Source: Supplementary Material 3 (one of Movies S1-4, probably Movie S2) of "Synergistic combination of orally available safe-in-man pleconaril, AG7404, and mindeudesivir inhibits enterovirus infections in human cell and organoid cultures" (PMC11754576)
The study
The authors test a combination of three orally available antivirals (pleconaril, AG7404 and mindeudesivir) against enteroviruses in human cell lines and in organoids of several organs.

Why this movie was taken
It belongs to a set of four films of heart organoids grown from human induced pluripotent stem cells, collected for infection on day 53 of differentiation. Organoids were infected with coxsackievirus B5 (CVB5) or mock-infected, with or without drugs (0.1 µM pleconaril, 1 µM AG7404, 10 µM mindeudesivir), and filmed after 72 h. The file has no caption or label, so which infection and treatment this organoid received is not known. Single brightfield view, 10x objective, Olympus CKX53 microscope with UC90 camera; no fluorescent marker. The films were later processed with software that measures contraction. Frame interval and scale are not given for the movie.

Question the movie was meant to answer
Does this heart organoid contract, and if so, where, how strongly and with what rhythm?

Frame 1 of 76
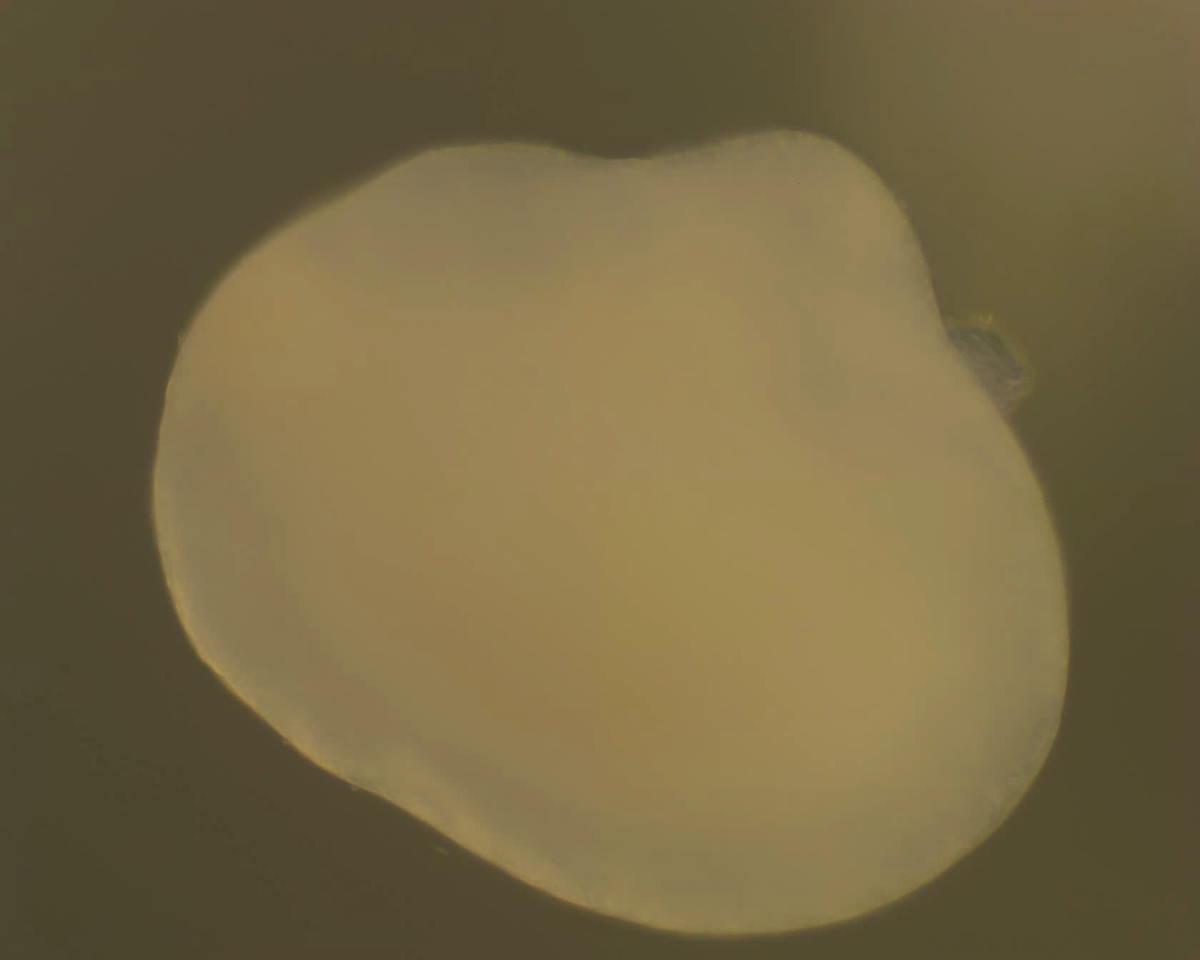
This heart organoid is a mass of tissue grown from human induced pluripotent stem cells, in which cardiomyocytes should supply the force, usually alongside stromal and endothelial- or epicardial-like cells. In working cardiac tissue, pacemaker-like cells depolarise spontaneously and gap junctions pass the action potential from cell to cell. Calcium entry triggers further release from the sarcoplasmic reticulum, sarcomeres shorten, and calcium reuptake lets them relax. A beat would therefore show as a brief, repeated inward pull of the tissue wherever coupled muscle lies.

Coxsackievirus B5 can threaten this by entering cardiomyocytes through CAR, the coxsackievirus-adenovirus receptor, and replicating until they lyse; in related coxsackieviruses, protease 2A also cleaves dystrophin, which links the contractile machinery to the membrane. The film tests whether contraction persists 72 h after infection or mock treatment, though this organoid's group is unknown.

Here the organoid is a cohesive, lobed body with a smooth, continuous margin and a thick, optically dense interior. Only a small ragged clump clings to one flank, probably shed cells or a loose outgrowth, so the tissue has not broken up. That does not exclude infection, because cells can lose function before they detach, and one frame cannot tell rest from contraction.

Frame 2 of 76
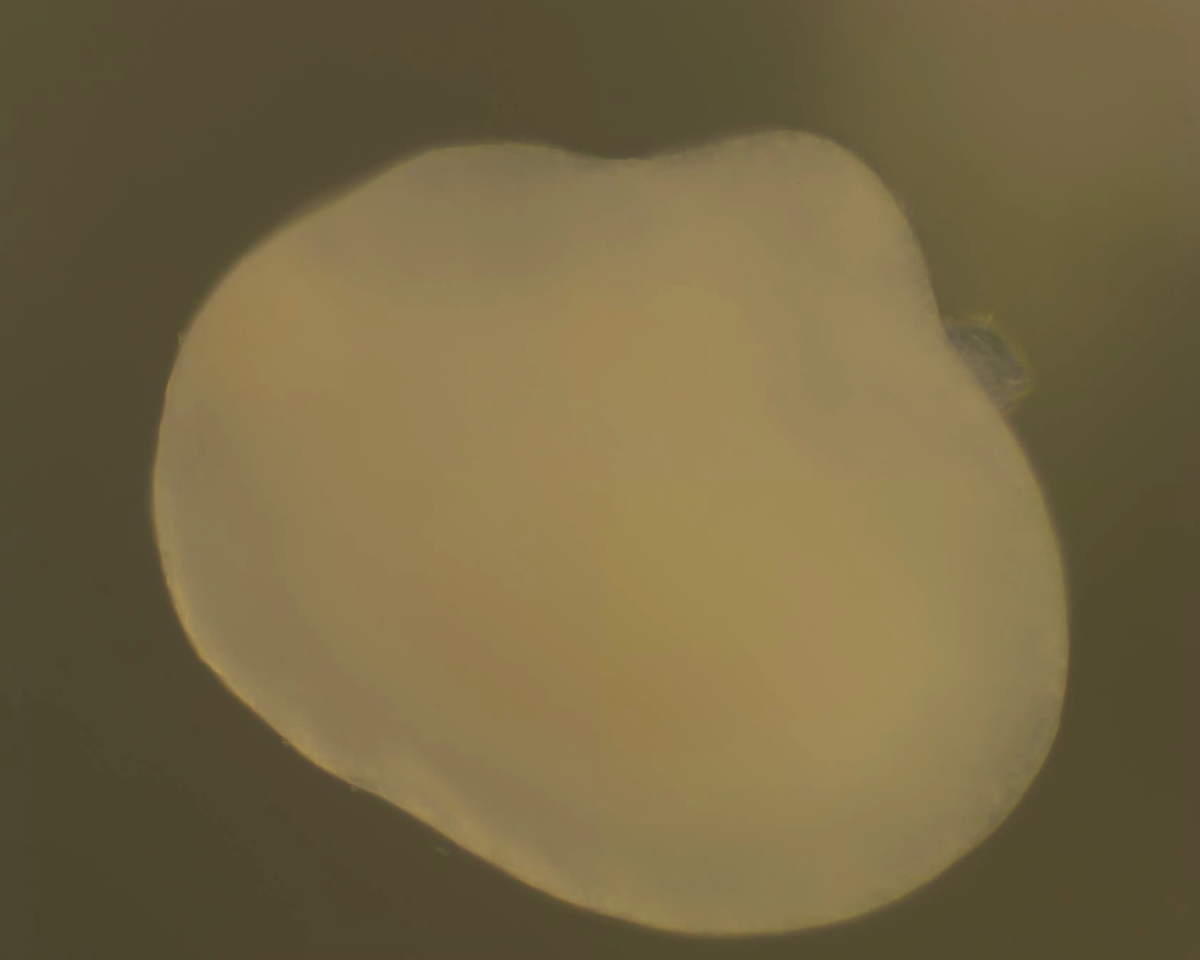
The heart organoid did not visibly contract over this single-frame step. Its margin, the notch between its upper lobes and the clump on its flank all hold their positions, and even the flank compared most closely shows no inward pull or shift of surface specks that would betray shortening muscle beneath it.

This fits tissue resting between beats, when calcium has been pumped back into the sarcoplasmic reticulum and the sarcomeres are relaxed. It fits equally well with muscle that has stopped beating, or with contraction too weak or too deep in the opaque core to move the surface. Because the frame interval is unknown and spontaneous beats in stem-cell-derived cardiac tissue can be a second or more apart, one still step says nothing yet about rhythm, infection or drug protection.

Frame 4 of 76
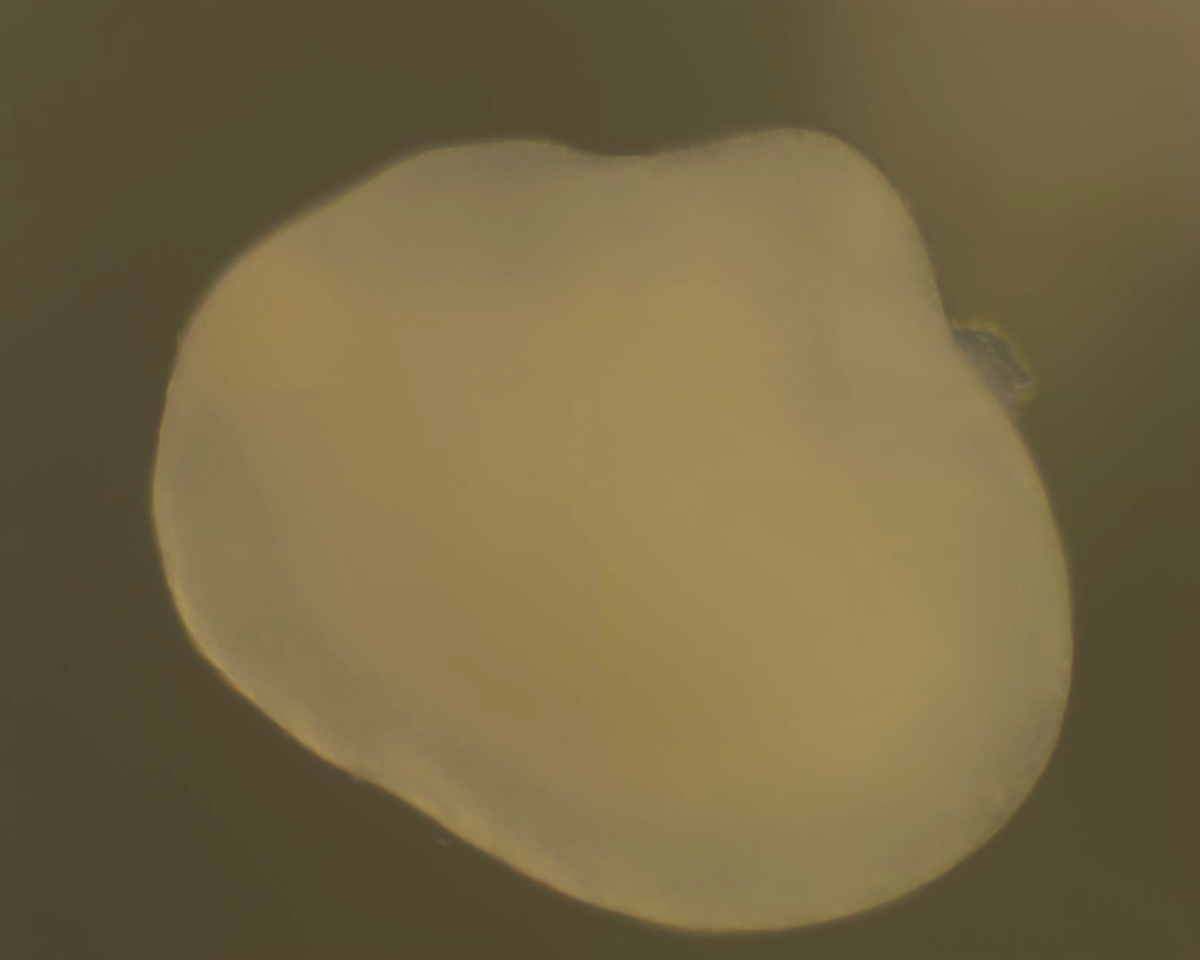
The heart organoid has probably begun a contraction. It holds still for one more frame, then its lower-left flank draws inward within a single frame step and the concavity there shifts toward the core. The top lobes and the flank bearing the clump move slightly outward in the same direction, while the far left margin barely moves. This uneven displacement looks more like deformation than simple drift, although a small shift or rocking of the whole body may contribute.

A likely cause is a patch of coupled cardiomyocytes near that flank shortening together after a calcium rise, with the nearly incompressible tissue pushed toward the opposite side. The abrupt onset after stillness suits an excited muscle twitch better than slow remodelling or swelling. It also makes the earlier stillness more likely to have been rest between beats. Relaxation back to the starting shape, then repetition, would confirm a beat; neither has yet been seen.

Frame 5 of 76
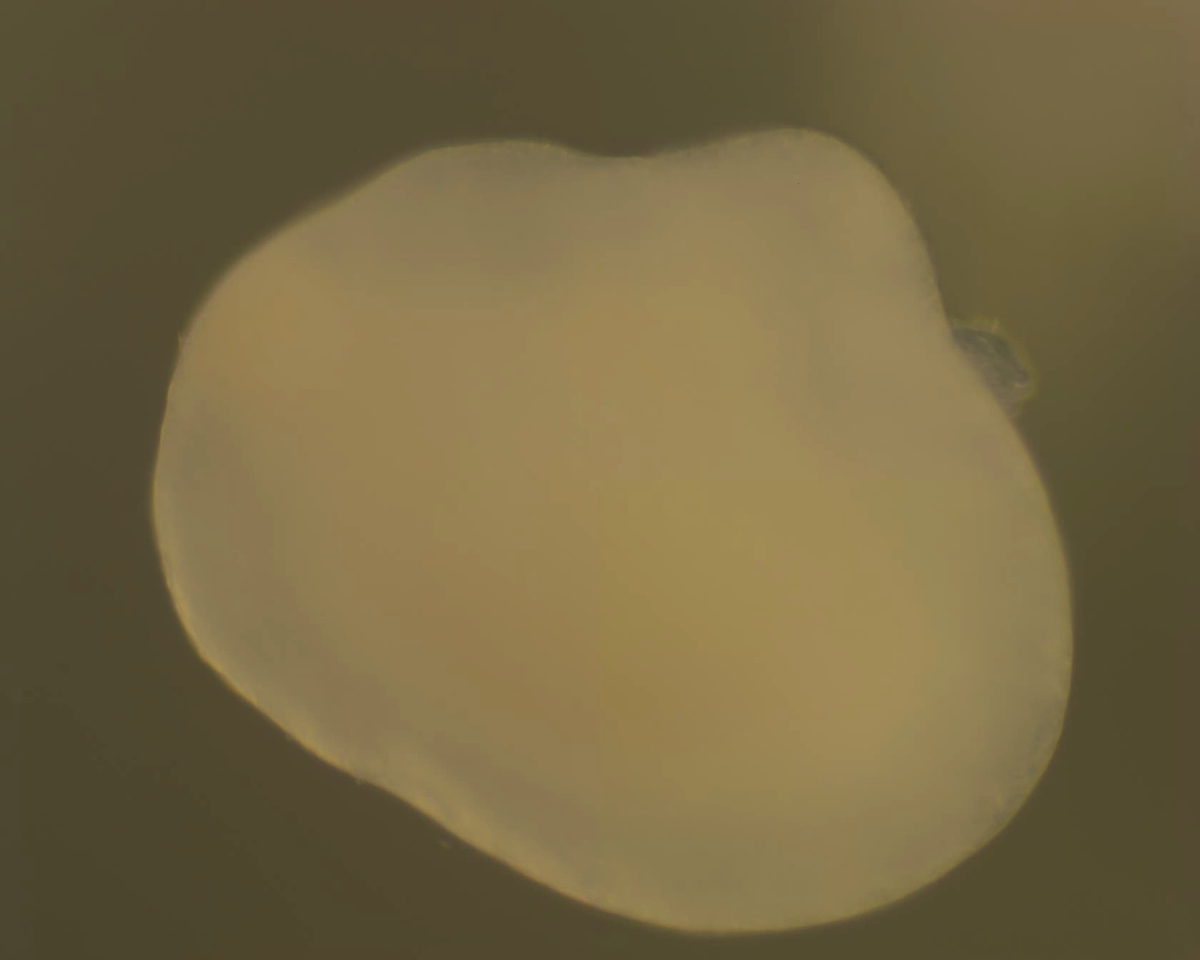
The organoid is probably at or just past peak shortening. Its lower-left flank stays mostly drawn in, and the right upper lobe and clump-bearing flank stay almost where they were. The rest has moved on: the lower margin has already recovered about a third to a half of its small inward shift, the lower-right margin moves a little further outward, and the upper-left shoulder begins to draw in.

If the earlier pull was a twitch, its fast phase has ended, with calcium still bound to troponin and cross-bridges still holding force at the flank. Reuptake into the sarcoplasmic reticulum usually makes relaxation slower than onset, so a brief hold is plausible. The persistence argues against single-frame flicker. The differing motion of neighbouring margins also argues against a simple lasting shift of the whole organoid and suits tissue being reshaped, although some rocking may contribute. A contraction is therefore likelier but still unconfirmed, and its strength and rhythm cannot yet be judged. A return of the flank toward its resting outline would favour a beat.

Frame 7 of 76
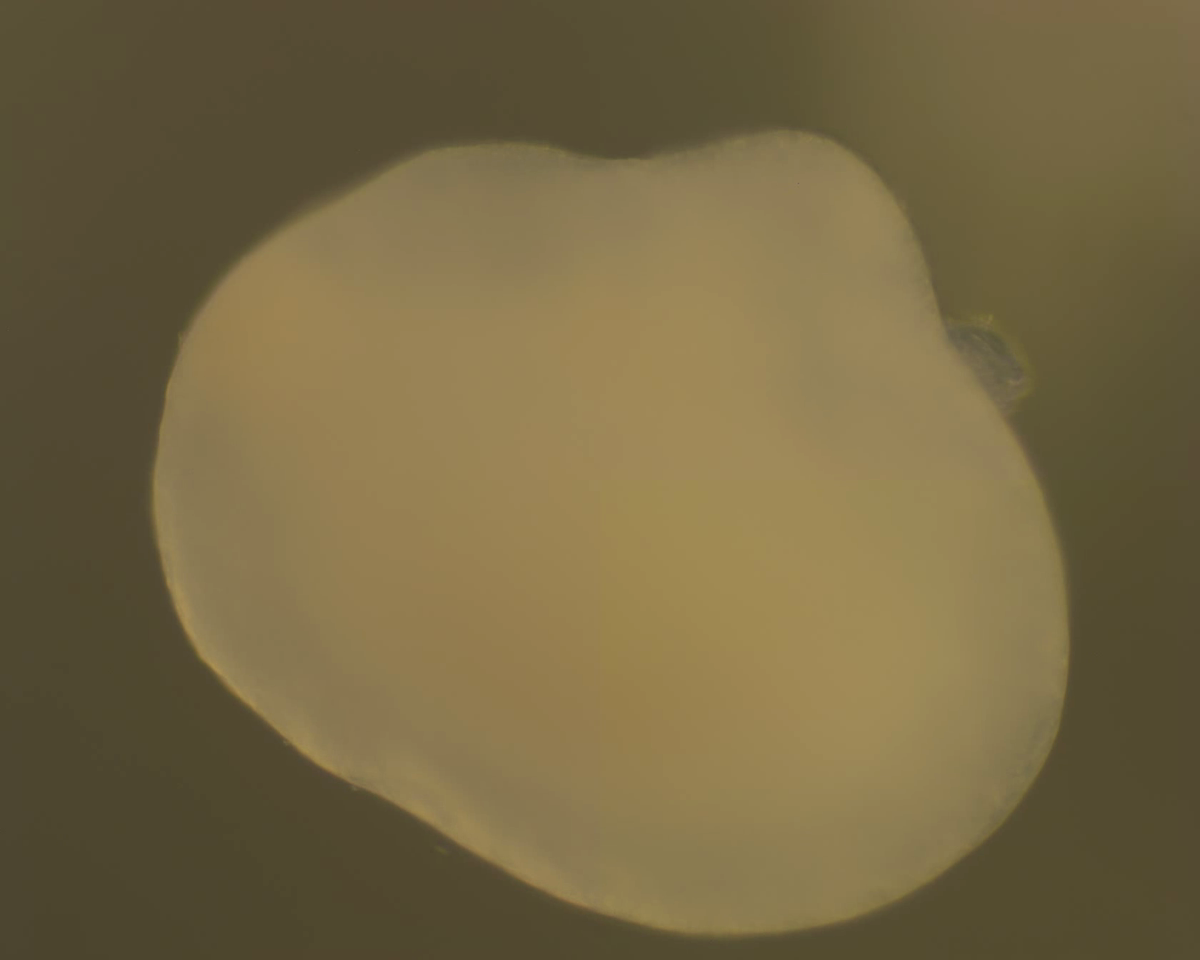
The organoid is now probably relaxing after a twitch. Its lower-left flank eases back outward over two frame steps, while the upper lobes and the clump-bearing side draw slightly inward, reversing the earlier displacement. The far left margin again barely moves, as if it sits near a fixed point.

This return weakens the idea of a lasting shift of the whole organoid. It also came on more gradually than the single-step pull, the asymmetry expected of heart muscle: calcium release switches cross-bridges on quickly, whereas relaxation must wait for SERCA to refill the sarcoplasmic reticulum and for calcium to leave troponin. Recoil of stretched titin and matrix probably helps push the flank out.

The tissue therefore probably still contracts, though the movement is small and rocking after a knock to the dish is not fully excluded. Full recovery is not certain yet, and rhythm needs a second beat.

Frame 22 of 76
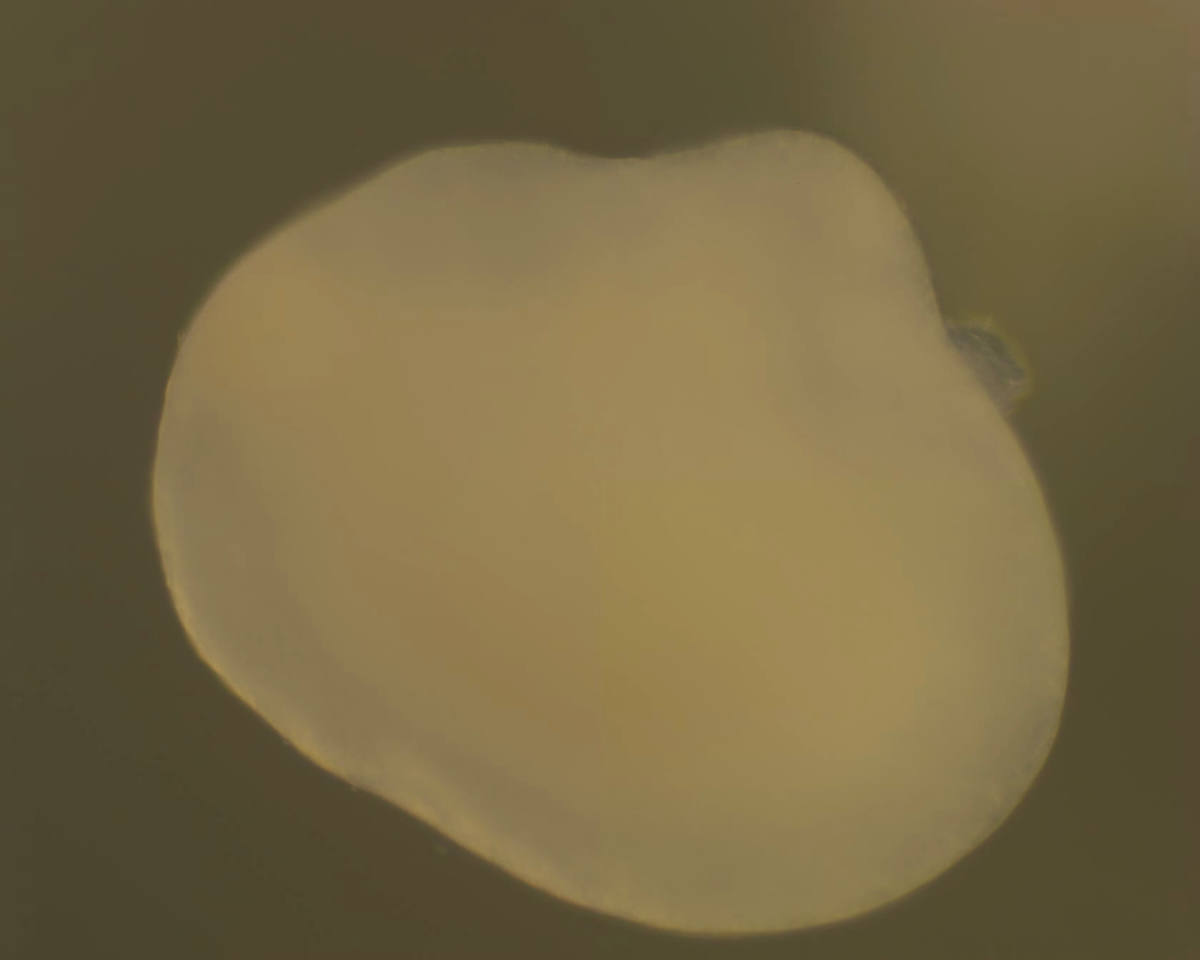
The heart organoid is beating. Two more contractions repeat the first. The lower-left flank pulls inward at frame 10, is deepest at frame 11 and eases out by frame 13; it pulls in again at frames 16 to 17 and recovers over frames 18 to 20. Each time its concavity sharpens while the clump-bearing side and right upper lobe move outward. This repetition makes a knock to the dish unlikely, so the earlier doubt about rocking as the cause can largely be dropped. Some pacemaker-like cells are therefore probably still firing, with coupled cardiomyocytes cycling calcium well enough both to shorten and to relax.

The three onsets so far are each a little over six frames apart, with about two quiet frames before each new pull. That already suggests a regular rhythm, although a rate needs the frame interval.

Between beats, the resting outline and attached clump match the earlier state, with no sign of lasting contracture or tissue loss. The small surface movement could reflect a limited muscle patch or passive tissue damping deeper force. Persistent beating cannot distinguish mock treatment, drug protection or infection that spares enough muscle.

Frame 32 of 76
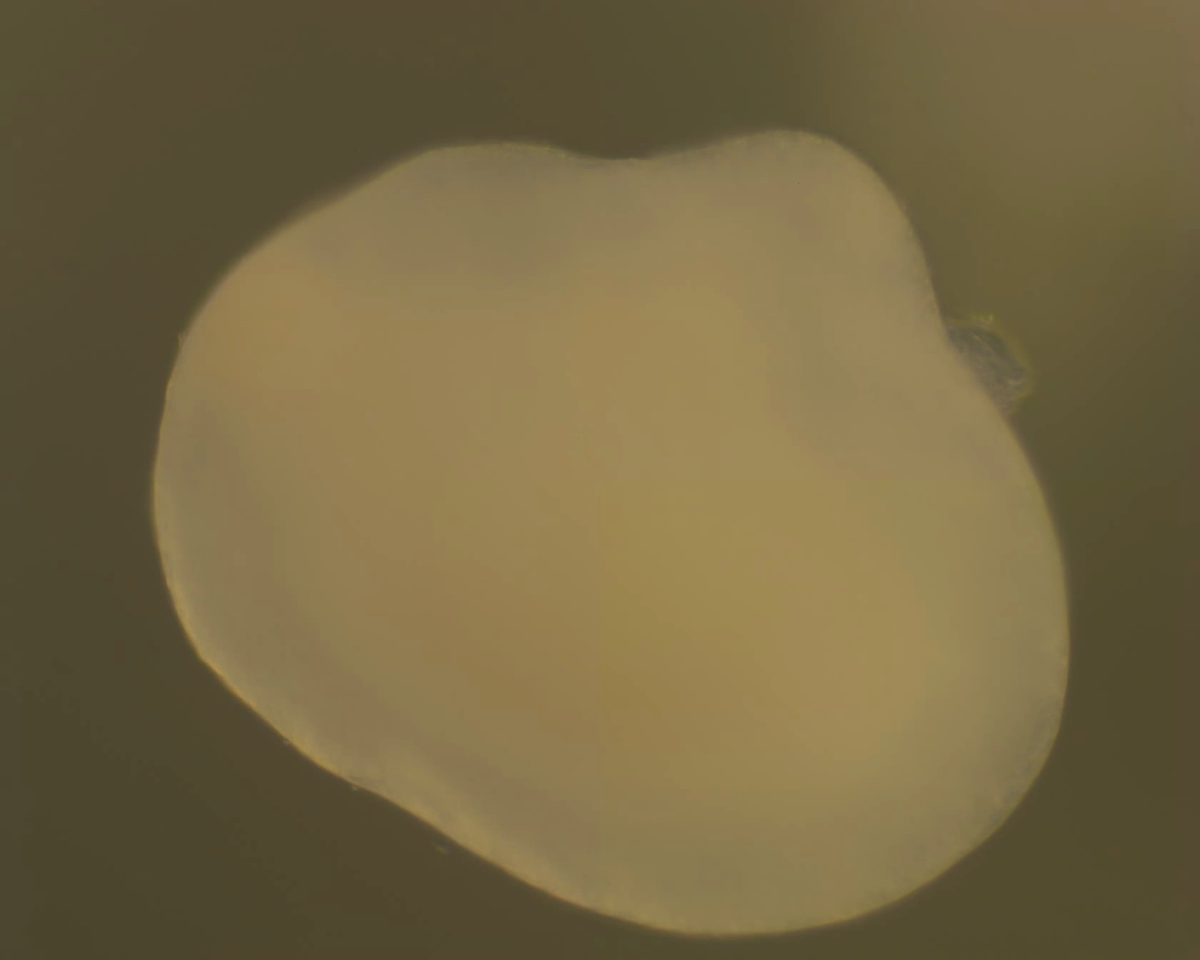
The heart organoid keeps beating, with no visible change in its resting state. It contracts twice more. The lower-left flank is drawn in at frames 23 and 24 and eases out by frame 26; after quiet frames 26 to 28 it pulls in at frame 29, is deepest at frame 30 and is close to rest by frame 32. Each time the margin below the attached clump bulges slightly outward. The same flank again moves most, so the beat probably shortens the same muscle each time, but the margins start to move together within the film's time resolution. Neither the pacemaker nor the route of conduction can therefore be located.

Both gaps are about six and a quarter frames, matching the two before them. Five evenly spaced beats suggest one dominant rhythm rather than competing sources.

The pulls look about as strong as before, and the resting outline is unchanged, so there is no sign of growing contracture, weakening or tissue loss. Calcium is probably still cleared well enough between beats for near-full relaxation.

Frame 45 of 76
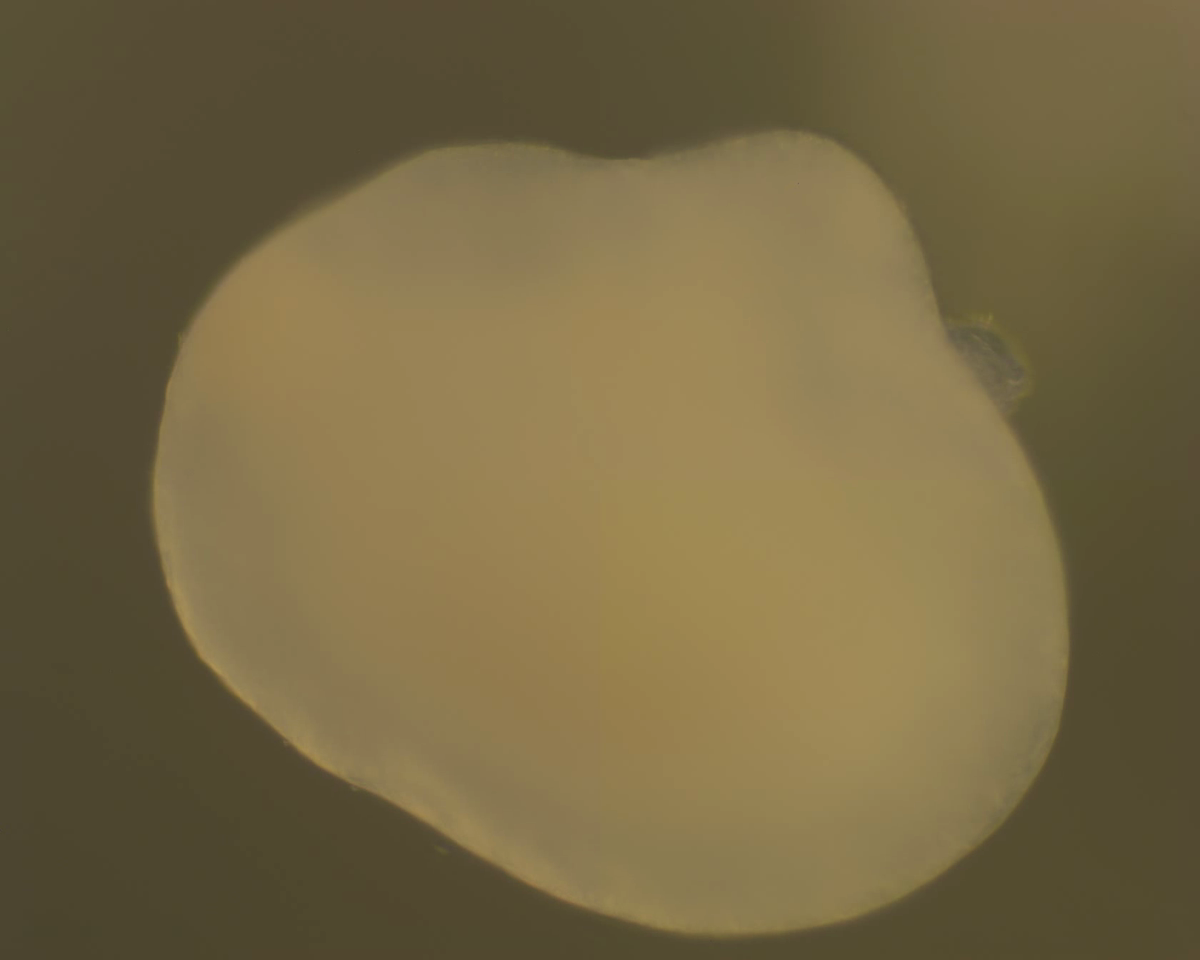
The heart organoid keeps a steady beat, and its resting state has not changed. It contracts twice more: the lower-left flank starts in at frame 35, is deepest at frame 36 and has relaxed by frames 38 to 39; after a short rest it pulls in at frame 42, stays drawn in at frame 43, and is close to rest by frame 45. The margin below the clump bulges slightly outward each time.

These onsets follow the last at gaps of about 6.4 and 6.3 frames, so seven beats now keep the same spacing. Such even timing suggests one dominant pacemaker group, probably depolarising through HCN current and spontaneous calcium release, rather than competing sources.

The pull is similarly small and the flank returns to the same outline, so the muscle shows no obvious fatigue, contracture or conduction failure. That steadiness shows preserved function in the moving region, but not whether the organoid was infected.

